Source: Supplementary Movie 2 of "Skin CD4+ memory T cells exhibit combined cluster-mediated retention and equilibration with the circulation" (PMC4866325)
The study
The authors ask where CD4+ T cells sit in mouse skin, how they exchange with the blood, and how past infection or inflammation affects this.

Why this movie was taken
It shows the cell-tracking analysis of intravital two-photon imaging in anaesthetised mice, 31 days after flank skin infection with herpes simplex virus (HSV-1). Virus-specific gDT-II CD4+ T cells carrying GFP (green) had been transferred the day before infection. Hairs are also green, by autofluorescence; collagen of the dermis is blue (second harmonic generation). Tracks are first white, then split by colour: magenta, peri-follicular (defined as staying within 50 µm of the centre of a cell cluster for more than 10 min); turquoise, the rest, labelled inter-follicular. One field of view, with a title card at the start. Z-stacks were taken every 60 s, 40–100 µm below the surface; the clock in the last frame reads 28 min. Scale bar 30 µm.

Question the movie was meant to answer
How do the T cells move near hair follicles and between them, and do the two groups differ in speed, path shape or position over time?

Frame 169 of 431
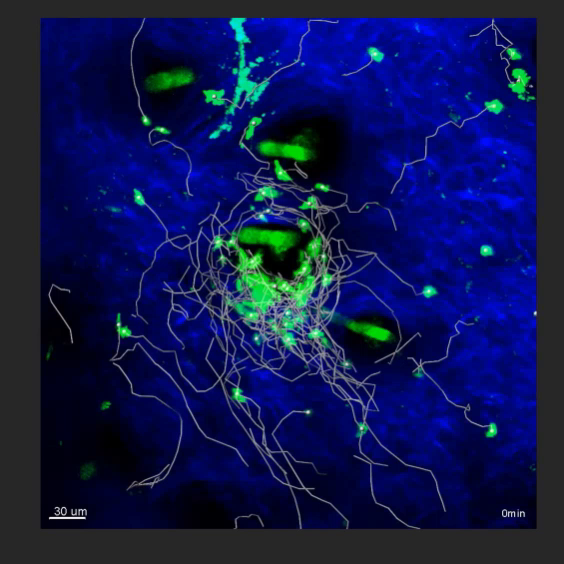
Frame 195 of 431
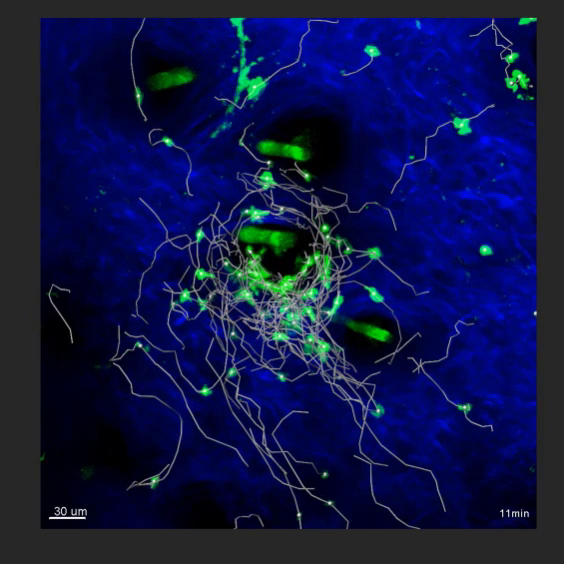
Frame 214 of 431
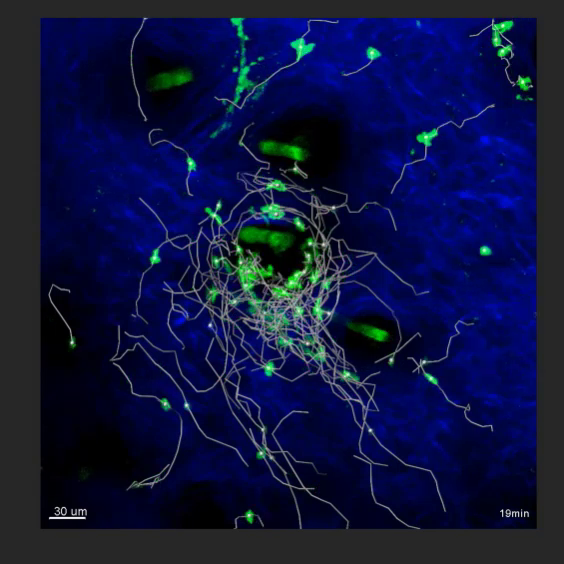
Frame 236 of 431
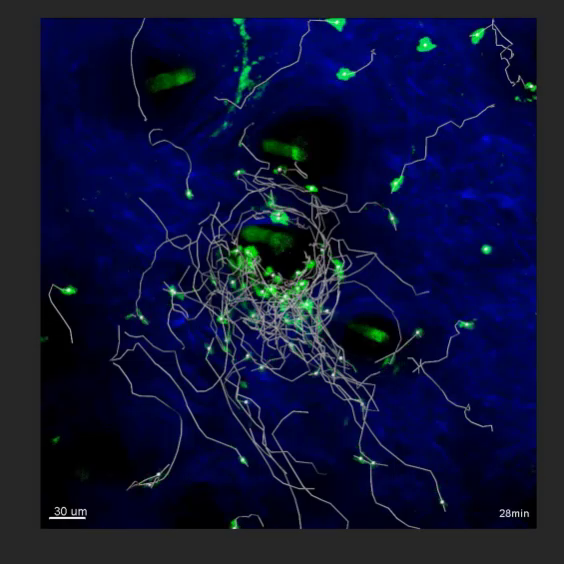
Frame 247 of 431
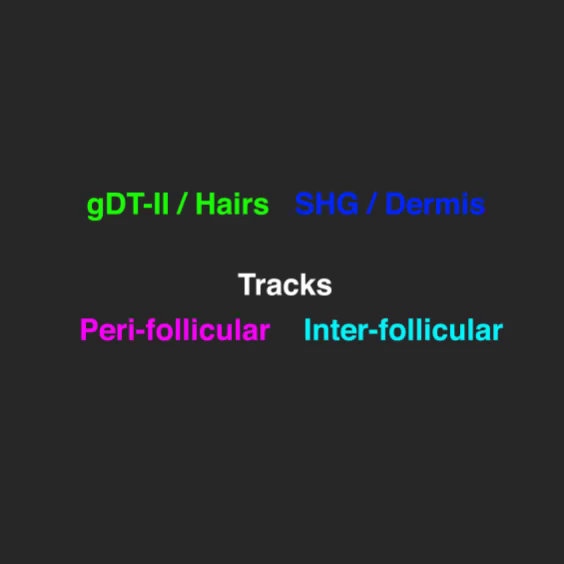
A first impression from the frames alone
A shared two-way corridor connects the niche to the dermis. Frames: several cells follow near-parallel, partly overlapping routes below the cluster. Some go outward, one peri-follicular cell comes inward, and one reverses. Cells of both classes use the route. Inference: a physical guide (blood or lymphatic vessel, nerve, aligned collagen) may channel traffic, so entry and exit might occur at a preferred gate instead of all round the rim. Opposed traffic argues against a simple one-way chemokine gradient.

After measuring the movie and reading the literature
T cells share one two-way skin route
Below one hair-follicle cluster of memory T cells, five tracked cells made four outward and two inward crossings along the same narrow strip of skin, more overlap than shuffled paths gave, but this was not seen in three other fields and what guides the cells was not tested.

What could not be tested comes first: nothing labels vessels or nerves and depth is lost in the projection, so the cause of the pattern is open. The test that could be repeated elsewhere did not find it in three other fields.

What is seen is this. Memory CD4 T cells crowd on the lower side of one hair follicle, and long paths run below it. Spots re-extracted at 29 time points give the same routes as the raw GFP, and the collagen image does not drift. The paths are not one corridor. A compact right-hand strip passes a smaller neighbouring follicle; looser paths lie about 70 µm to the left. At 90 µm from the cluster, 5 of 17 crossing tracks make 6 of 21 crossings in the strip: four outward, two inward, one inward crossing being a cell that turned back. They are spread over some 20 minutes and include both track classes.

Picking a strip by eye flatters it, so I scanned the whole field for its busiest spot and did the same for shuffled tracks. The best spot is this strip, with 12 shared path pairs against about 7 (p = 0.012 to 0.036 by three shuffles). Several measurements are weaker: the 5 µm overlap (p = 0.076), the southern tracks under bearing jitter (p = 0.053), and the left paths, which are at chance. There is no significant gate at the rim around the main centre, the result shifts with centre and radius, and a four-track gate would be missed. In three fields of the other movie the same scan finds nothing (p = 0.89, 0.50, 0.15), though it finds a planted five-track strip in each; tracks there are short.

Inter-follicular paths follow the local collagen grain better than when moved elsewhere (p = 0.001), southern ones too (p = 0.009), but the strip alone is borderline (p = 0.056), or not significant on time-averaged collagen (p = 0.12 to 0.14). It lies on locally bright collagen, not on a dark vessel-like band. In other fields alignment is marginal or absent under the strict null.

The best reading is partial guidance by collagen and follicles, cells going either way; chance is the main rival, and a thin vessel or nerve remains possible. Opposed traffic argues against a one-way gradient as sole cause.

The paper reports balanced entry and exit (Fig. 6e) and draws these tracks (Fig. 6b) without remarking on a route in what I read. CD4 cells following dermal collagen and fibronectin is known. What is left is one two-way strip in one field, worth checking with vessel and nerve labels in three dimensions.

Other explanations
1. Coincidence plus a crowded southern side: about 20%. For: no significant rim gate for the main centre, left paths at chance, south jitter p = 0.053, no repeat in 3 of 3 fields by a test that finds a planted strip. Against: place-corrected overlap p = 0.012–0.036.
2. A vessel, lymphatic or nerve as guide: about 15%. For: repeated use in both directions. Against: nothing labelled; the strip is locally SHG-bright, not SHG-dark as a wide vessel might be. A thin vessel or nerve is not excluded.
3. Traffic between neighbouring follicles. May explain track 46, which turns along the small follicle; does not explain 41, 66 and 67, which run to, or come from, well below it. Overlaps with the best reading.
4. Drift or tracking artefact: about 3%. Against: drift at most 0.2 px, opposed directions, raw GFP agrees.
5. One-way chemokine gradient as sole cause: opposed traffic argues against it, but cells could differ in receptors. Untested.

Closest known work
Nearest: PMC7393769 (opened at passages). Th1 CD4 cells migrate along fibronectin and SHG collagen fibres in inflamed mouse ear dermis. Same: CD4 cells, dermis, fibre guidance, two-photon. Differs: acute inflammation, ear, no follicle cluster. What is left as new is only one strip, in one field, used both ways by cells of a memory peri-follicular cluster.
PMC8143438 (passages): Treg clusters at flank hair follicles with cells moving in, within and out, some right round the follicle; no strip described in the passages.
PMC7237890 (passages): spleen T cells follow perivascular paths for entry only, one-directional; here traffic is two-way and no vessel is shown.
PMC5063845 (passages): review of matrix and fibre-associated cells as scaffold, with apparently random, non-directional movement.
PMC4099935 (passages): skin T-cell review; no such route in the passages.

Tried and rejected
One shared corridor for the whole bundle: rejected; only the right limb shares ground above chance. Preferred gate at the rim: not supported for the main centre, unstable with centre and radius, and a 4-track gate would be missed. Separate exit (right) and entry (left) routes: 4 out/2 in v 1 out/4 in, p = 0.24. Wide SHG-dark vessel under the strip: not seen. Drift: excluded by SHG; small-crop hair registration failed and was not used. Whole-field pair count in the other movie: failed its planted control, replaced by the window test. Fibre alignment as a general feature: rotation null p at most 0.002 in three other fields, but relocation null p = 0.042, 0.056, 0.47, so largely shared overall grain. Depth: not readable from the projection.

